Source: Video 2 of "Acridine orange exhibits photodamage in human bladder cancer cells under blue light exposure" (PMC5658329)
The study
The authors stain cultured human bladder cancer lines (5637, T24) and an immortalized uroepithelial line (SV-Huc-1) with acridine orange (AO), a dye that accumulates in acidic organelles, expose them to blue LED light, and test how the cells respond.

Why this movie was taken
It is one of three matching movies, one per cell line, following cells with or without the combined treatment. This one shows 5637 cells, as labelled in the frames. Left panel: control. Right panel: AO-PDT (1 μg/ml AO for 30 min, blue light for 30 s, then fresh medium). Treatment came before filming. Images are greyscale from a CytoSmart live-cell imaging system; no fluorescent marker is described for this movie. The two panels are separate recordings, synchronized and placed side by side. The Methods give one image every 15 min for 36 h; how the 450 movie frames map onto these images is not stated. No clock or scale bar is visible in the frames shown.

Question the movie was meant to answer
How do the number, shape and coverage of 5637 cells over 36 h compare between control and AO-PDT?

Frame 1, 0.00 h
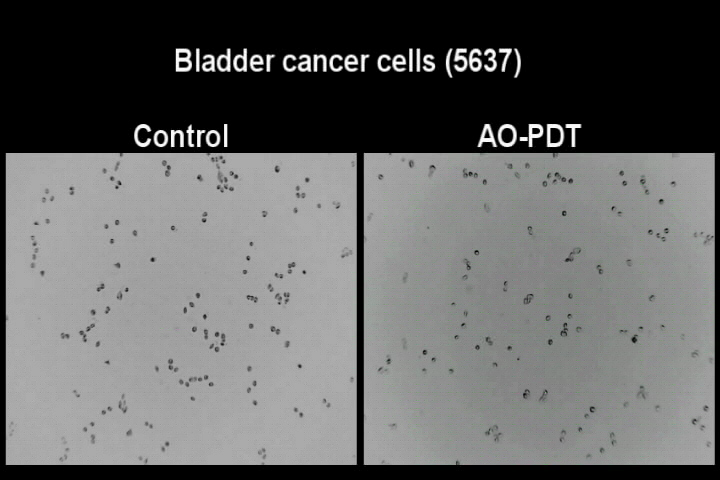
The 5637 cells are epithelial cells from a human bladder carcinoma. On a culture surface such cells normally grip through integrin adhesions, flatten by pushing out actin-driven lamellipodia, crawl, round up briefly to divide, and build cohesive islands that merge into a sheet. Acridine orange is a weak base that crosses membranes freely, becomes protonated in acidic lysosomes and endosomes and is trapped there; it also binds nucleic acids. Blue light excites the dye, which can generate reactive oxygen species that damage lysosomal membranes, DNA and whatever lies nearby. The experiment asks whether cells given this insult can still spread, survive and multiply.

At the start, both populations are sparse and mostly compact and rounded, as single cells, pairs and short chains with wide bare substrate between them. In the control, a few cells are already elongated or triangular, so some have begun to spread. The compact outlines may be recently plated cells that have not flattened, or the thick bodies of attached cells whose thin lamellae are not resolved. Because the untreated cells share them, they cannot be read as photodamage. The treated cells, already dosed and illuminated, show no obvious collapse or fragmentation at this resolution. The treated field holds about 120 cells against about 160 in the control, so each population is best judged against its own starting density.

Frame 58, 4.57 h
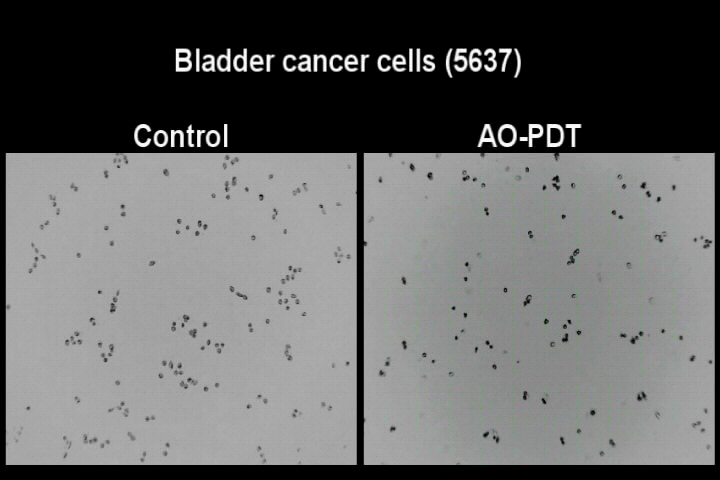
The two populations have parted: the control cells crawl and regroup, while the treated cells stay in place and condense. Untreated cells travel several cell diameters, leaving and joining loose clusters, which requires working adhesions, actomyosin and ATP. Since they move while still looking compact, they are probably attached, with the thin lamella unresolved. One lone cell below and right of centre, single and almost still for two hours, becomes a tight pair of smaller bodies at 2.4 h with no neighbour approaching, so it very probably divided. The total has hardly changed yet.

Treated cells show no crawling from the first images. Many first turn pale, faintest at about 1.5 h, then become small, dark and dense: a few by 1.5 h, about half between 2 and 4 h, while others are still pale at 4.57 h. This cell-by-cell timing argues against a focus shift alone. Shrinkage and condensation in cells that do not move suggest dying cells. The delay after illumination fits damage that spreads, perhaps from ruptured lysosomes: 5637 cells in the authors' companion dye recording lose their vesicular acridine orange to the rest of the cell within half a minute of imaging. In HeLa cells photoexcited acridine orange also damages DNA [PMC8616321], so lysosomes need not be the only route, and apoptosis cannot be told from necrosis here. Most bodies remain attached, so cell number does not yet report the loss.

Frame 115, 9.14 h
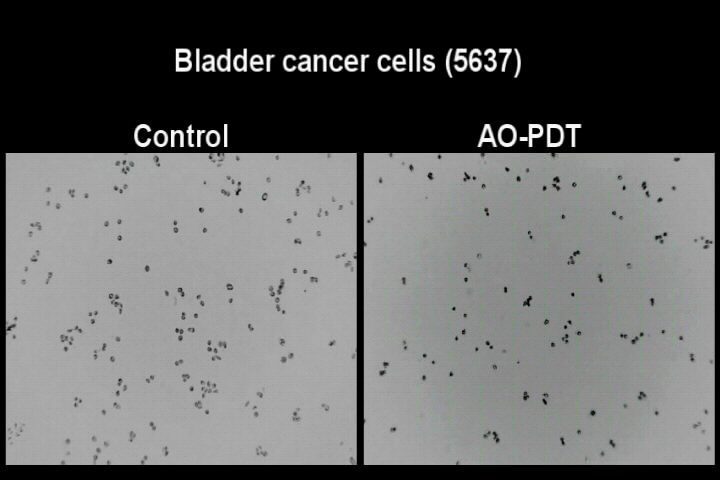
The control cells keep migrating and exchanging neighbours, while most of the treated population finishes condensing and shows no recovery. Untreated 5637 cells repeatedly form, stretch and break up short chains, so their contacts remain loose and their motility machinery stays powered. They have not yet built stable islands. Their number is now about a fifth above the start and has risen as much in the middle of the field as overall, so division is probably adding cells beyond those crossing the edge. Motility varies from cell to cell: one dark, rounded control cell near the upper clusters barely moves, and a lone dark cell left of centre has moved by less than a cell diameter or so since the start.

Most treated cells are fixed at the positions they held at 4.57 h. The stragglers, including cells right of centre that were pale or almost invisible, become small and dense, mostly by about 7 h, which supports the pale-then-condensed sequence. A few cells are still pale at 9.14 h. Cells probably differ in dye load or antioxidant capacity, and so in how long they resist the injury. After condensing, the bodies change little, and a few become smaller or fainter. Their persistence probably reflects residual attachment of dead or dying cells, not survival.

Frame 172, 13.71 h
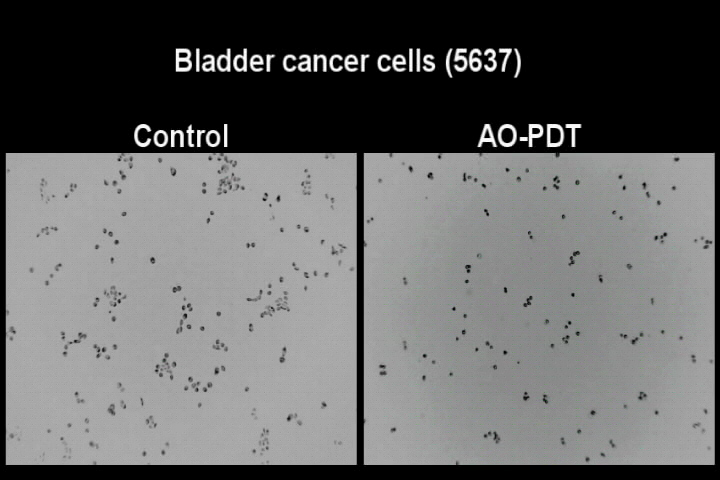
The untreated cells are beginning to hold together in larger groups while they multiply. Clusters left and right of centre keep roughly the same places through the interval while members shift within them, and a group of about 20 cells assembles near the top by about 13 h. Other cells still travel singly, and the central cells rearrange into a looser chain, so contacts now outlast some individual movements but remain breakable. E-cadherin-type junctions may be slowing cells that meet, although no junction is visible. Several clustered cells look paler, perhaps because they are flatter. Arrivals clearly contribute to these groups, but division does too: a lone cell right of and above centre stays single and nearly still for about an hour, splits into two at 13.71 h with no other cell nearby, and total number is now about 1.4 times the start.

The treated cells show no renewed crawling, spreading or grouping. At least two of the remaining pale cells condense abruptly, at about 9.6 h and 11.4 h, so resistance to the injury varies by many hours. Most bodies remain where they were, with only small displacements, and a few, including one toward the right edge, become fainter. That probably reflects slow breakdown or loosening of dead cells, and further supports loss of viability rather than a temporary pause in motility.

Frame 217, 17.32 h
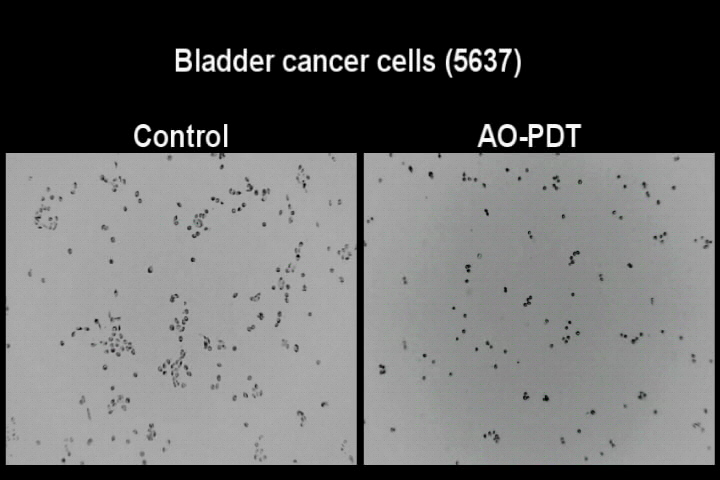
The untreated cells are still remodelling their groups, with contacts strong enough to gather cells but too weak to hold a fixed island. The large upper group loosens after about 15 h: some members move toward the field centre, while others string out into a chain. The left-of-centre cluster merges with cells below it, and the central chain meets a lower cluster to form a column. Because these groups move in different directions, stage drift cannot explain it. The upper group's breakup weakens my earlier suggestion that contacts are becoming more durable; traction probably still competes with cell–cell adhesion. Division continues: at lower right a dark, swollen, round cell with one small companion at 14.3–14.5 h gives way to several bodies by 15.2 h. Only one more cell is seen moving in, so the round cell probably divided. Two cells near the top also become dark and round at about 14–15 h, possibly entering mitosis, but neighbours crowd in and their daughters cannot be followed. Total number is now about 1.5 times the start.

Among the treated cells, a pale pair right of centre condenses between 13.7 and 16.3 h. The rest stay essentially fixed and condensed, with no renewed migration or spreading, which extends the evidence for lasting loss of function. Their retained bodies still make cell number a poor measure of survival.

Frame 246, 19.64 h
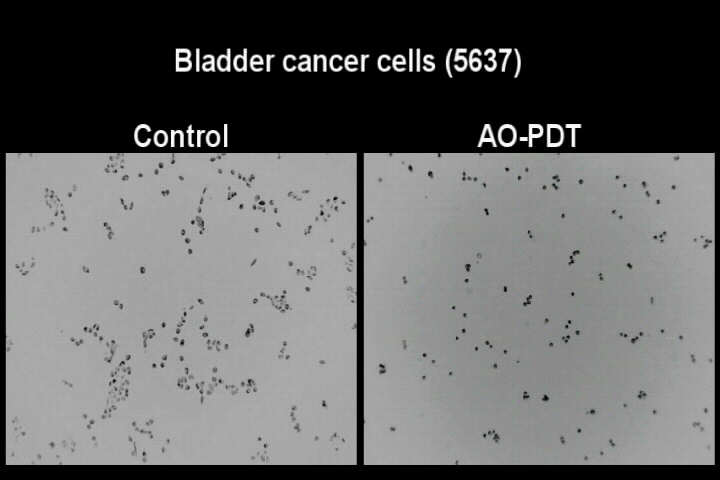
The untreated cells keep pulling groups together and apart within an hour or two, which supports the view that traction still outcompetes cell–cell adhesion. The central column narrows into a thin file by about 18.1 h, then opens into an arc and a lower chain. Meanwhile the left-of-centre cluster packs into an elongated mass, and part of the straggling line on the right gathers into a compact knot. Narrow files probably form when crawling cells stay attached and stretch one another, whereas knots suggest that some contacts hold briefly.

One dark, isolated cell left of centre swings about two diameters out and back, ending near where it began, so it crawls without travelling; it has been in this patch since the start. Right of centre, two or three dark cells touch at about 18.3 h, one large, dark, rounded body stands there at 18.8 h, and a close group follows by 19.6 h. Division is possible, but cells overlapping and parting would look the same. The population as a whole is growing, to about 1.7 times its starting number, with a similar rise away from the field edges.

The treated bodies stay condensed and in place, without resumed crawling or spreading, so the loss of function persists.

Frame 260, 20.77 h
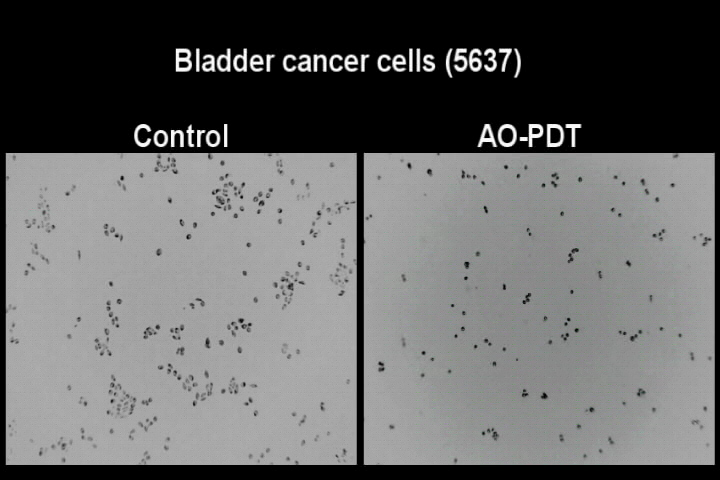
The untreated cells again gather and scatter within about an hour, so traction is still breaking contacts as others form. Near the top, a stretched file and its neighbours draw together from about 20 h into a loose group of some 20 cells, close to where an earlier group broke up. The right-hand knot gains members and lengthens, while the central arc splits into small knots. The left-of-centre mass shortens into a more compact island as cells above it form a separate string. Regrouping probably reflects chance meetings and brief adhesion, though attraction between cells cannot be excluded. Arrivals can explain the larger groups, so no single group demonstrates division, but the whole field now holds about 1.8 times its starting number.

The dark, isolated cell left of centre shifts steadily by about three cell diameters, so its back-and-forth crawling continues.

The treated bodies keep their arrangement, with only a slight shared shift that looks like drift rather than crawling. One of the last pale cells, left of centre, darkens at about 20 h without moving. None shows renewed spreading or migration.

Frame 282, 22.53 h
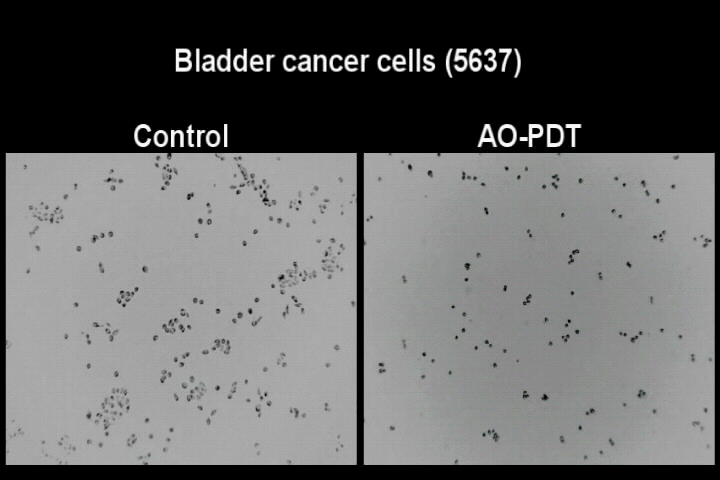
The untreated cells keep reshuffling, but their groups now differ in how long they last. The large group near the top holds until about 21.1 h, then stretches within an hour into a diagonal file, as if cells crawling apart were still tethered to one another. The straggling cells at upper left instead draw together into a compact, paler island. The lower left-of-centre mass loosens at its edges yet stays together, as it has for several hours, so adhesion can sometimes outlast traction, probably where cells have more neighbours. The right-hand knot rounds up, then stretches toward the cluster at the edge and nearly joins it. The paleness of crowded cells may mean flattening, but focus could contribute.

The dark, isolated cell left of centre retraces its path, going back about three cell diameters and slowing at the end without dividing. Total cell number pauses here at about 1.7 times the start, perhaps because cells leave the field or overlap in packed groups, so regrouping accounts for this interval's changes.

The treated bodies stay condensed and fixed, with no recovery of motility or spreading.

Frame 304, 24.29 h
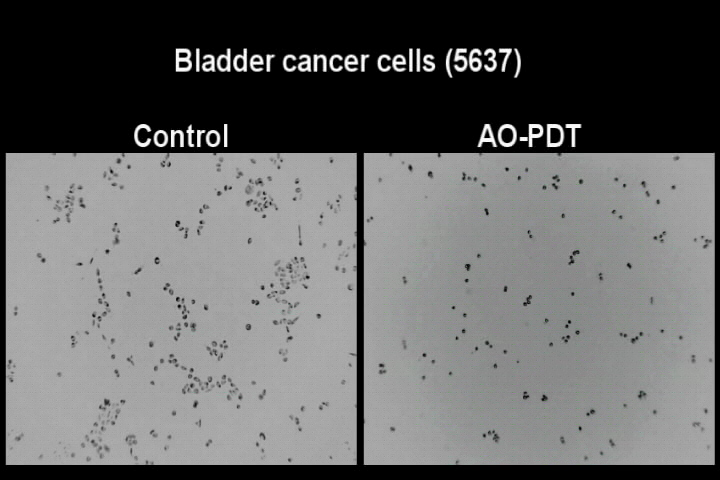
The untreated cells keep trading tight clusters for files, and small groups look the less durable. The right-hand knot and edge cluster, nearly joined before, come together by about 24 h. The edge cluster moves inward and packs into a compact, pale island, while the knot's cells string out below it. Near the top, the diagonal file draws back into a rounded group, as if tethered cells closed the gaps once traction relaxed. Conversely, a tight knot of about eight cells left of centre unwinds into a long file, taking in neighbours. The larger lower-left mass narrows but stays together, consistent with many neighbours stabilizing a group. A thin, spindle-shaped cell above the island is probably strongly polarized or stretched. Growth resumes, to about 1.9 times the starting number, and at the right edge a lone round cell, nearly still for half an hour or more, gives way to two at 23.5 h, a probable division.

The treated bodies stay condensed, without spreading or grouping. One right of centre appears to shift slightly while its neighbours stay put; loosening is likelier than renewed crawling, but a rare survivor cannot be excluded.

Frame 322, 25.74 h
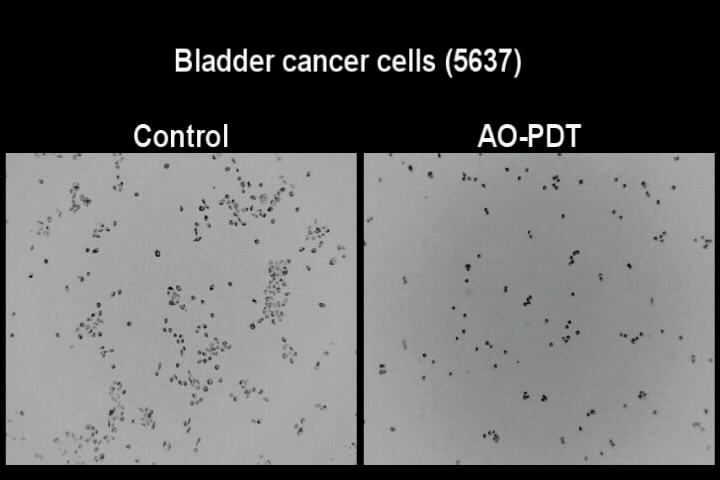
The untreated cells show that group size alone does not make a group durable. The right-hand island draws in much of the file below it, lengthening into a packed column by 25.7 h. A few cells at the far end are left behind as a separate knot, as if tension snapped the weakest contact. Yet the lower-left mass loosens and sheds cells, and the large upper group opens into a net, so I would withdraw the idea that many neighbours reliably stabilize a group. The balance of traction and adhesion probably shifts locally: the left file contracts into a knot, while the central file curls at its upper end and breaks up below.

A dark, round cell beside the island barely moves and does not divide over nearly 1.5 h, so this appearance alone is weak evidence of mitosis. The population nevertheless reaches about twice its starting number, as expected if many cells are completing a cycle.

The treated bodies stay condensed and fixed. The one suspected of moving shows no further clear displacement, favouring passive loosening over a crawling survivor.

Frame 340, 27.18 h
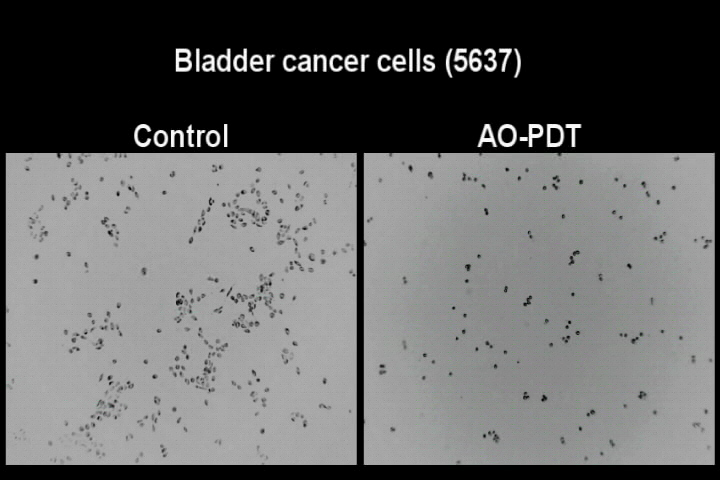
The untreated cells are again turning one dense island into new groups, which further weakens the idea that dense packing makes an island durable. The right-hand column first widens at its lower end, then splits lengthwise by about 26.9 h. Within the next quarter-hour or so its cells spread inward as a looser cluster, almost meeting the central knot. Thin, spindle-shaped cells in the gap are probably polarized crawlers or cells stretched between groups. Below them, scattered cells draw into a branched group.

In the upper net, a large pale body present from the start lengthens into a curved strip as smaller cells come to ring it. It may be one well-spread, possibly polyploid cell, or several pressed together. The dark, isolated cell left of centre drifts two or three diameters and pales without dividing, so darkness can be transient. Around it the population keeps growing, to a little over twice its starting number.

The treated bodies stay condensed and in place, including the one suspected of moving, so there is still no recovery.

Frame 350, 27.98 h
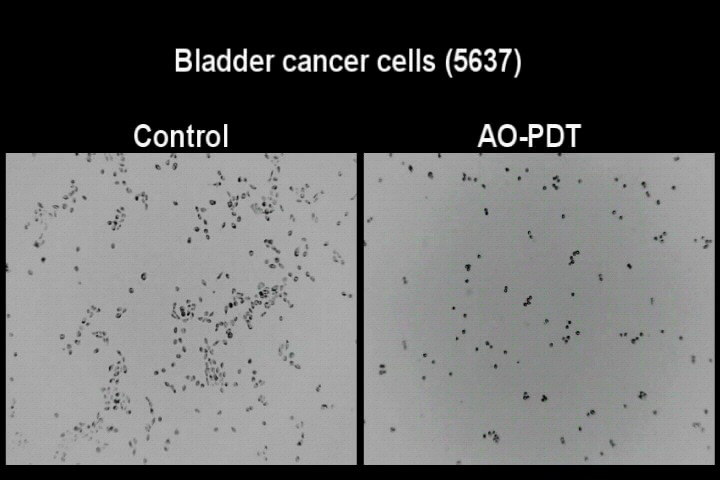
The untreated cells dissolve one network while linking other groups, so traction and adhesion are still closely balanced. The upper net opens by about 27.4 h and its members scatter, mixing with cells from the adjoining file, which breaks up too. The large pale body first thins into a strip bridging dark cells, then shortens into a broad patch by about 27.7 h. Stretching and recoiling as a unit favours one well-spread cell whose far attachment let go, though several cells pressed together remain possible.

Right of centre, the loose cluster lengthens into a diagonal band that nearly reaches the central knot, while the branched group below packs into a narrow, paler mass. The dark, isolated cell, which had paled, darkens again while barely moving and without dividing, so its contrast probably follows reversible changes in shape or focus. Rearrangement and growth run together: the field now holds about 2.3 times its starting number.

The treated bodies stay condensed and fixed, with no recovery.

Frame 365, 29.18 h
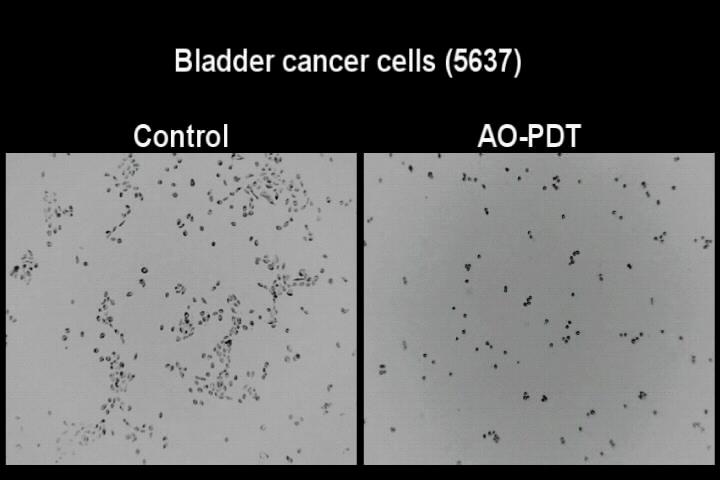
The untreated cells split one network and extend another, so their contacts still reform on new partners. The diagonal band right of centre parts by about 29.2 h: its far end becomes a separate branched cluster, while the inner cells join the central knot to the lower group through a short file. Stretched links probably yield where traction exceeds adhesion. The left-hand chain joins the lower-left mass as a column, and scattered upper cells gather into a broad, paler group. The large pale body is still a broad patch at 28.7 h but can no longer be distinguished within this group by 29.2 h, so its identity stays unresolved.

A clump of about 15 cells enters at the left edge. Its first dark members stand at the edge from about 28.4 h, and the rest appear by 29.2 h. The images at about 28.7 and 28.9 h are identical, so the apparent jump spans some half an hour, in which its front advances about two cell diameters, ordinary crawling for these cells. Such entry adds to a population now about 2.5 times its starting number. The dark, isolated cell stays nearly still and undivided, though by 28.4 h the end of a file comes close to it.

The treated bodies remain condensed and fixed.

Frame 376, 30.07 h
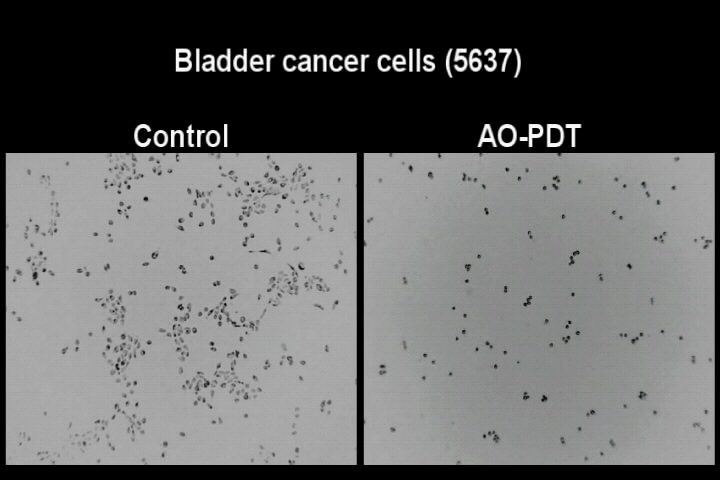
The untreated cells again trade links between groups, and one isolated cell shows active crawling. The dark cell left of centre shifts three to four diameters back into its usual patch and by 30.07 h carries a thin process, probably a protrusion or a stretched adhesion. It is motile and viable, but has still not divided.

The branched cluster on the right loses its file to the centre and rounds into an island by 29.75 h. By 30.07 h it has opened again, joined to the centre by a stretched string, with thin spindle cells above it. The central network parts into an upper arc and a separate lower group. The left-edge clump thins into a loose string with cells above it. Pulled-out cells fit traction between partners.

Positions change in steps of roughly a quarter-hour, matching the stated imaging interval, so apparent jumps partly reflect sparse sampling. Cell number keeps climbing, to about 2.7 times the start, and it has risen as much in the middle of the field as overall, which entry across the edges alone would not readily produce.

The treated bodies stay condensed and fixed.

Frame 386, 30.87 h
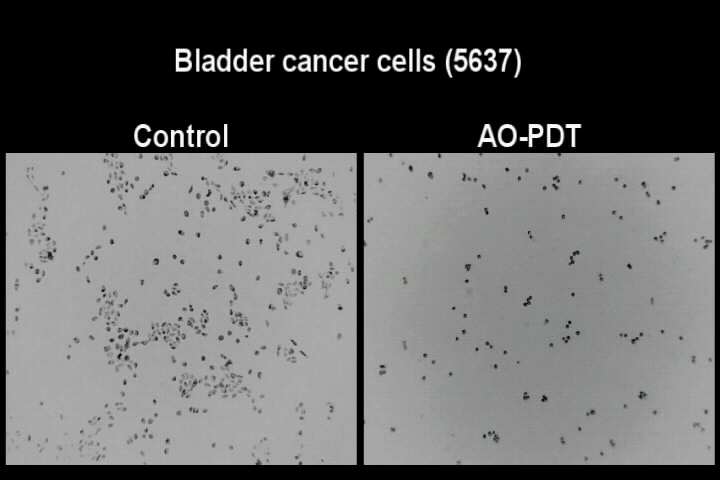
The untreated cells break one bridge and build another, so the network is rewired while total number, about 2.8 times the start, changes little within the interval. The taut string joining the central arc to the right-hand island is gone by 30.31 h, and the island then loosens. The arc meanwhile reaches the lower-left mass through a file by 30.63 h. By 30.87 h most of it is packed into a cluster hanging on a narrow link, and its right end has split off as a knot. Traction probably snaps the stretched contact, while new adhesions draw the meeting cells together.

The dark isolated cell loses its thin process by 30.31 h and stays nearly still, fitting a retracted protrusion or released tail. In the upper right group a large pale body lengthens between neighbours by 30.63 h, then appears as a darker, star-shaped body, probably one spread cell contracting while still anchored; it may be the earlier large body, but continuity is unproven.

The treated bodies stay condensed and fixed.

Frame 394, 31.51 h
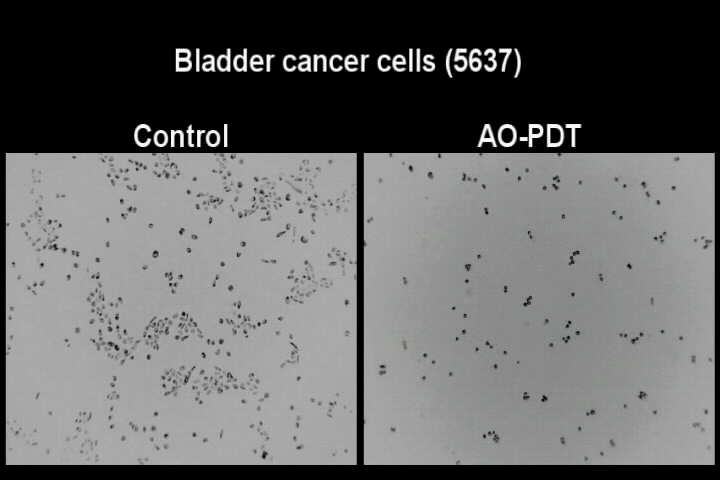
The untreated cells pack the central cluster and then open it again within about half an hour, so even a dense group keeps rearranging. The cluster at the end of the narrow link rounds into an oval by 31.19 h. By 31.51 h it has become an arch, with one foot still close to the lower-left mass, as if members were pulled outward while neighbours kept hold. The knot beside it spreads into a short branched string. In contrast, the group below draws two loose clumps into one band, and the loosened right-hand island regathers, so adhesion is winning in some places as traction wins in others.

The star-shaped body in the upper right group is gone by 31.19 h. A pale, elongated body lies nearby at 31.51 h, possibly the same cell re-extended, but continuity is lost. The dark isolated cell barely moves and remains undivided. Regrouping explains the changing shapes of these groups, but not the population, which now stands at about three times its starting number.

The treated bodies stay condensed and fixed.

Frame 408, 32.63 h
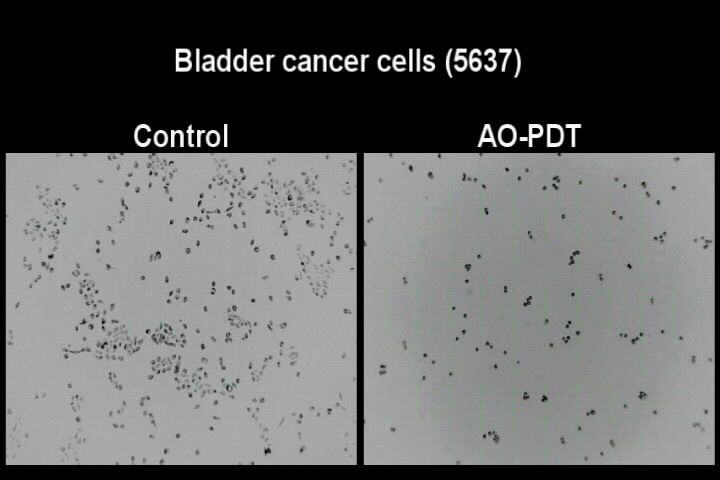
The untreated cells stretch and regather their links within an hour, and one isolated cell gains a neighbour by contact rather than clear division. The small clump below the dark cell pulls out into a diagonal file by 32.07 h, then is compact again by 32.47 h, as if cells stayed tethered while traction rose and fell. A pale, elongated cell, probably from the file's upper end, appears beside the dark cell by 32.47 h, and the two are touching by 32.63 h. This sequence shows how arrival can mimic a dividing pair, so a new pair counts as division only where no neighbour was close.

The central arch flattens and joins the lower-left mass by 31.91 h, then retracts into a compact knot separated by a narrow gap. The lower-left mass also rounds up, but keeps a thin file trailing outward, while the band below bends and begins to part. Contraction probably breaks the weakest contacts while others hold. Cell number holds at about three times the start, with no clear gain over this hour.

The treated bodies stay condensed and fixed, with no recovery.

